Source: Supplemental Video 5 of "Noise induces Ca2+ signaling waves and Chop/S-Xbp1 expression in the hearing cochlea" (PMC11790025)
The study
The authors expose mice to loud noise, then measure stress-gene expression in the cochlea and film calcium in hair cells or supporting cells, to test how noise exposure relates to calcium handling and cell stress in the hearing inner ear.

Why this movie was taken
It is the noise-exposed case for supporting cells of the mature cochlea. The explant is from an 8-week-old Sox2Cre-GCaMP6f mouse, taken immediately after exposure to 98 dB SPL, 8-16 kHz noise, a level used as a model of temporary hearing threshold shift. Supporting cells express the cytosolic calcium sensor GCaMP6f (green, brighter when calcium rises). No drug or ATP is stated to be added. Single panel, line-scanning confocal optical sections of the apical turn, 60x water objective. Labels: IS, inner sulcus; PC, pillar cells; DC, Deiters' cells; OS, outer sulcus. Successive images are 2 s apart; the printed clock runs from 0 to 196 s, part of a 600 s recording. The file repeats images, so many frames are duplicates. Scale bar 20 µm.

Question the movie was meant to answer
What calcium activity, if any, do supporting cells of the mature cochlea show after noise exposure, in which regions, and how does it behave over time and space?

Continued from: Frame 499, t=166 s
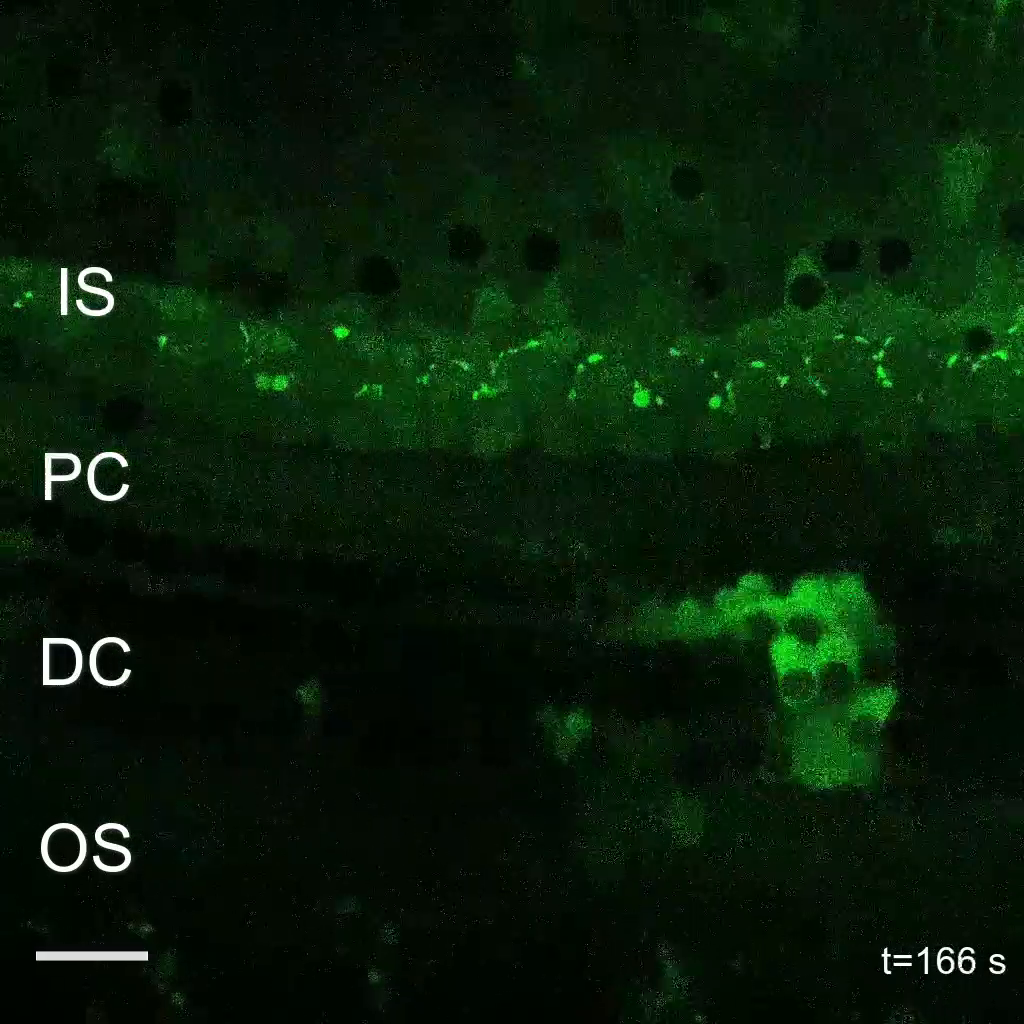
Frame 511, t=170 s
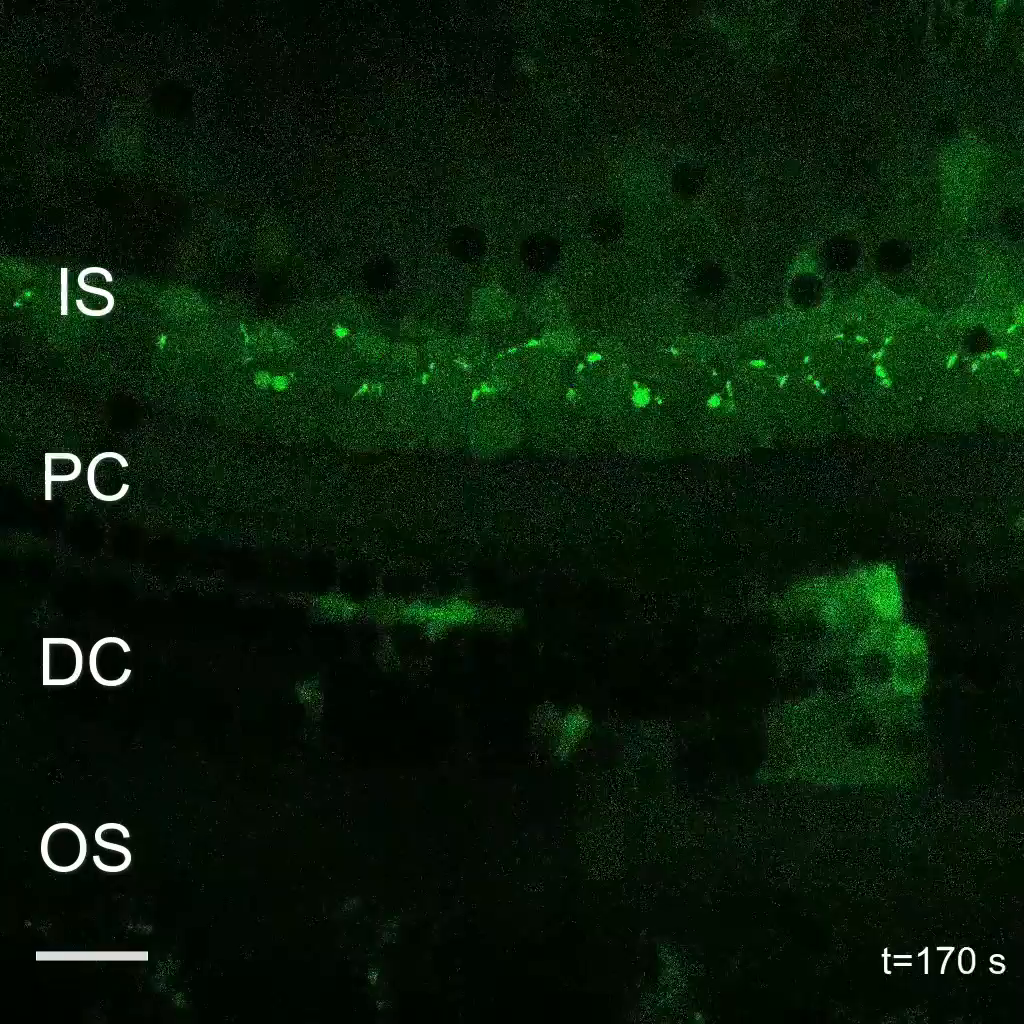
The Deiters' wave is still advancing, but row by row, while a separate calcium rise starts well behind it. By 168 s cells around the dark discs in the middle rows carry the front about 5-6 µm further. That edge then holds to 170 s, while the inner row and the outer sheet advance by similar amounts to catch up. Such staggered steps fit a variable delay in each cell. Most tissue behind is dimming, and the brightest cells are now at the inner and middle leading edge; the outer sheet is much fainter, so the signal may be weakening there.

By 170 s a strip about 40 µm long, near the pillar-Deiters' border, lights up with about 45 µm of unlit tissue between it and the wave. It is probably a new start, or a signal from outside this optical section. It seems to overlap where this wave was lit at 156 s, suggesting re-excitability within about 14 s, although the same cells cannot be confirmed.

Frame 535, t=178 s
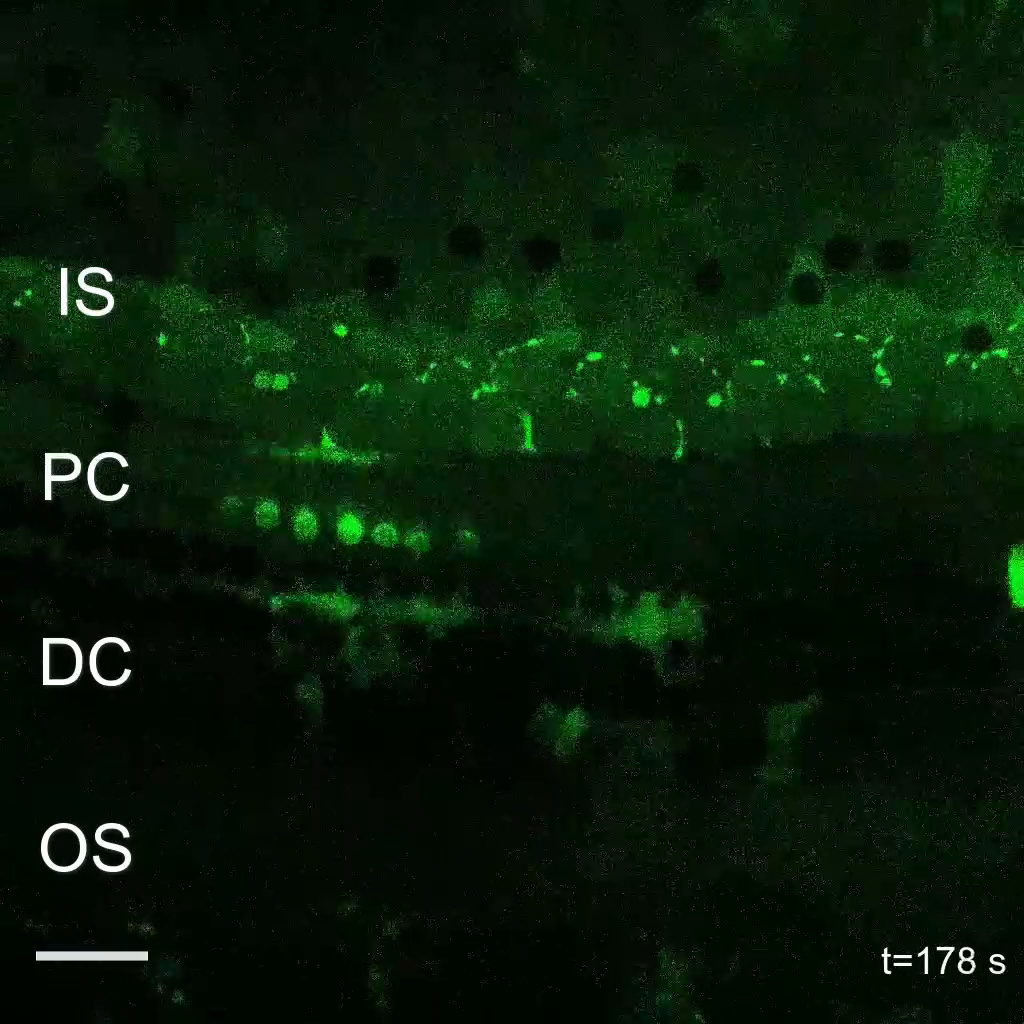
The older Deiters' wave ends while the strip behind it becomes a wave of its own. By 172 s the older sheet has almost cleared, its late-recruited leading cells included, so loss of calcium is again nearly collective. The strip then carries its front about 25 µm by 174 s (12 µm/s), lighting fine processes between probable outer hair cells. It dims and holds at 176 s, then gains about 7 µm by 178 s: another pause and renewal.

Signal also passes toward the inner side. Two outer pillar profiles about 20 µm apart glow weakly from 172 s, yet only at 176-178 s does the row fill to about seven, brightest around the first. An inner pillar bar follows at 178 s. This order favours radial Deiters'-to-pillar spread, by IP3 or ATP. Two thin processes, probably of inner phalangeal or border cells, light in turn about 27 µm apart.

An intensely bright cell at the field edge by 178 s may mark another start or a wave entering.

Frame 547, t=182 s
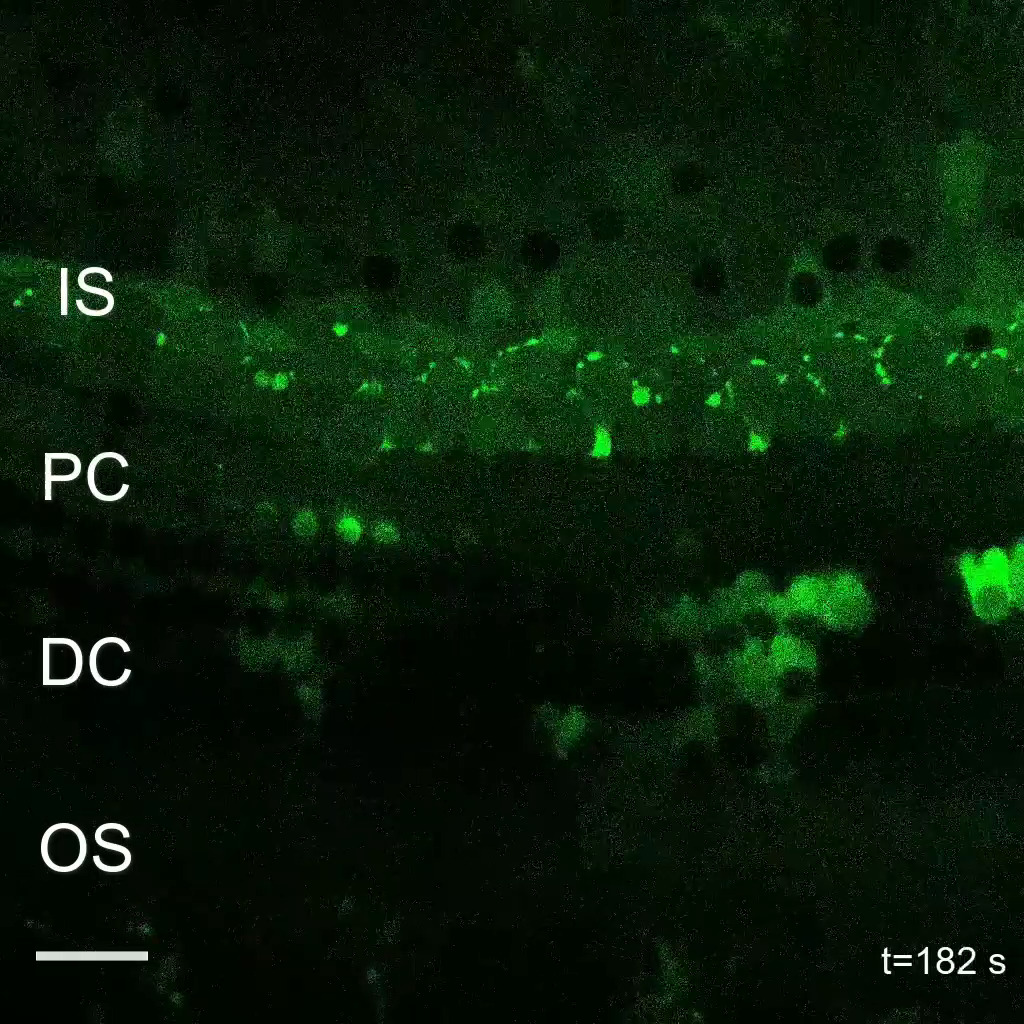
The Deiters' wave renews itself again and heads toward a second calcium rise entering from the field edge. Its inner row gains about 13 µm by 180 s and 17 µm by 182 s (7-8 µm/s), with new cells brightest and those behind dimming; the next row lags, gaining about 7 µm in the last step. The intense edge cell is joined by neighbours reaching about 9 µm inward, so this is now a wave, with roughly 16 µm of quiet tissue between the fronts.

Behind, the pillar row clears from its ends inward, its first and brightest profile lasting longest, while the inner pillar bar vanishes.

Thin cells along the inner pillar edge, probably inner phalangeal or border cells, flash at sites about 14 µm apart, but not in order. After the two at 178 s, a farther one lights at 180 s, and the intervening two only at 182 s. Simple relay along this row does not predict that; variable delays to shared ATP, or spread outside this plane, could.

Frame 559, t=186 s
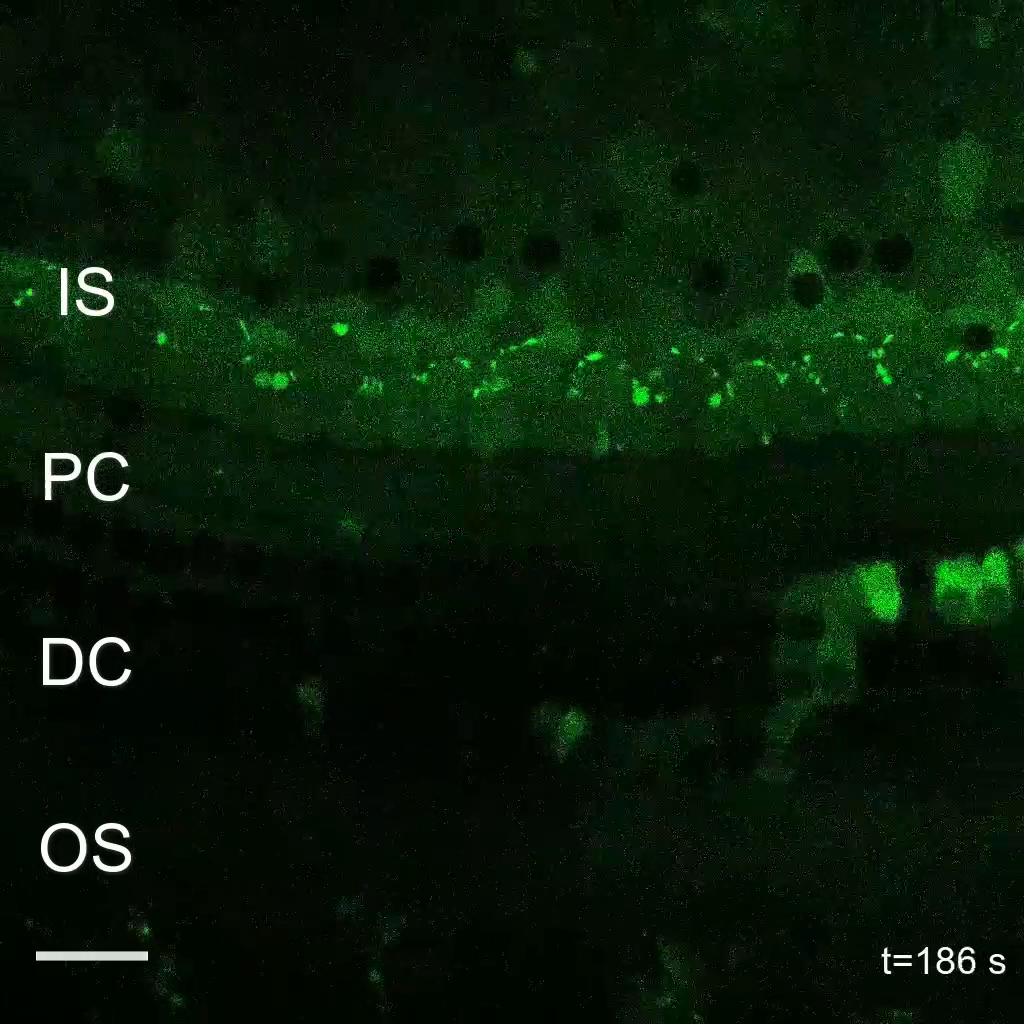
Two Deiters' cell waves are now closing on each other but have not met. The older wave still moves by alternating rows: by 184 s the inner row holds and dims while middle-row cells light around round, dimmer profiles, probably nuclei or hair cells, gaining about 7 µm. By 186 s the middle row has mostly cleared and one new inner-row cell, about 6 µm further on, is the brightest of this wave. The entering wave gains only 4 µm by 184 s, then stalls and begins to dim, leaving about 5-6 µm of unlit tissue, perhaps one cell. If that cell responds, it could be triggered from either side; tissue behind each front may be briefly refractory.

At the inner pillar edge, the farthest thin cell brightens by 184 s into a tapered process reaching the threads, then clears within 2 s. Its nearest responding cell, about 14 µm away, has already dimmed by 184 s, while another about 43 µm away stays bright from 182 to 184 s and then fades too. Recovery is thus fast but not simultaneous in every cell. The outer pillar row is nearly dark, and the threads stay steady.

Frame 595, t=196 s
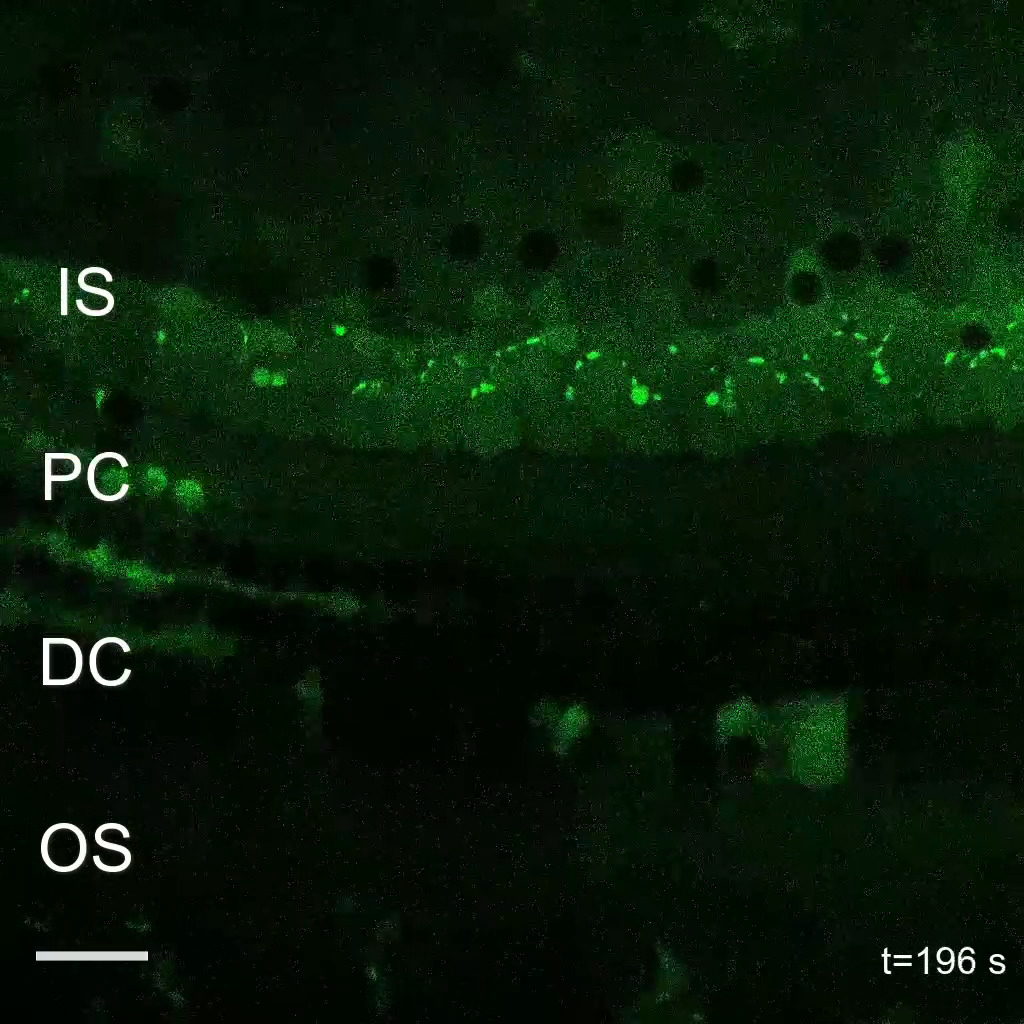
The two Deiters' waves meet and extinguish. By 188 s the quiet cell between them lights around a dim disc, probably its nucleus. The entering side has nearly cleared, and nothing spreads onward. This last cell outlasts its older neighbour at 190 s, is faint at 192 s and dark by 194 s. Each wave probably ran into tissue still refractory from the other, although messenger depletion would look similar.

Another wave starts at the opposite end of the field: a Deiters' patch appears at 190 s, then bright processes between probable outer hair cells by 194 s. Outer pillar profiles join only at 196 s, again favouring Deiters'-to-pillar spread. A thin process then lights at the inner pillar edge while the Deiters' line extends roughly 20 µm; two different images share the 196 s clock, so speed is uncertain. Outer cells about 65 µm beyond also light, without a visible path.

These adult supporting cells thus produce recurrent, self-limiting waves without stated agonist. Without an unexposed explant here, noise cannot be called their cause.

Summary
Supporting cells of this adult, noise-exposed cochlea rest quietly between calcium waves that run through the pillar and Deiters' cells. At 0 s a radial line of cells from the pillar region to the outer sulcus is already raised. It clears by 12 s, while a slower wave (about 3 µm/s) follows the inner pillar edge until about 20 s. No new wave is seen until 104 s. Then a pillar and Deiters' wave starts within 2 s, spreads and clears by 118 s; another starts in the same tissue at 136 s, spreads both ways and is gone by 144 s. The inner sulcus has its own wave from about 140 to 156 s. Deiters' waves recur from 154-156 s, mostly at 7-12 µm/s with pauses; two meet at 160 s and two more at 188 s, and neither pair continues past the meeting. Another is starting at 196 s. Most cells clear calcium within seconds. In other adult mouse cochleas, fast waves (about 7 µm/s) begin at damaged outer hair cells and shrink when ATP receptors are blocked, while slow waves (1-3 µm/s) need gap junctions and not extracellular ATP (PMC6312409). By speed, most waves here resemble the fast kind and the inner pillar one the slow kind; no messenger is tested here.

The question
The movie clearly shows that these supporting cells have spontaneous calcium activity, with no agonist stated to be added. Waves pass between pillar and Deiters' cells (104-118, 136-142 and 154-196 s). They are intermittent, self-limiting and able to recur in the same region within about 14-30 s. The inner sulcus flashes and carries one wave (140-156 s), while outer sulcus responses are few and local. Single-cell transients also occur.

The movie answers only partly for the noise effect. The paper's companion movie of an unexposed adult explant (Supplemental Video 4) shows no comparable flash or wave over the same time, which fits more activity after noise. It is one explant each, with a different focal plane and dimmer tissue, and adult supporting cells can make waves without noise (PMC6312409), so dissection damage is another possible trigger. Only 196 of 600 s is shown, and early focus drift and a single optical plane limit source and speed estimates.

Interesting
1. Waves advance in unequal, row-by-row steps (158-186 s), keep bright fronts and go out on meeting (160 and 188-194 s). This suggests regeneration in each cell followed by a short refractory period, since part of one Deiters' row rises again 14 s after its first rise. Moderately sure. Test: uncage IP3 at two sites with varied delays, then block connexins or purinergic receptors.

2. Outer cells at the same place near the Deiters' border brighten at about the time a pillar and Deiters' wave starts or advances 65-90 µm away (104 and 196 s), with no lit path. This could mean shared extracellular ATP, out-of-plane spread or coincidence. Low confidence. Test: fast volume imaging with an ATP sensor, comparing timing with chance and adding apyrase.

3. One outer sulcus cell is bright at the start and fades smoothly, to half by about 56 s and nearly to its neighbours' level by 80 s, without recruiting them. It could be a cell slowly clearing calcium, a damaged cell losing sensor, or a cell leaving focus, since nearby compact cells change brightness as the focus drifts. Low confidence. Test: ratiometric volume imaging with a viability dye, and unexposed controls.

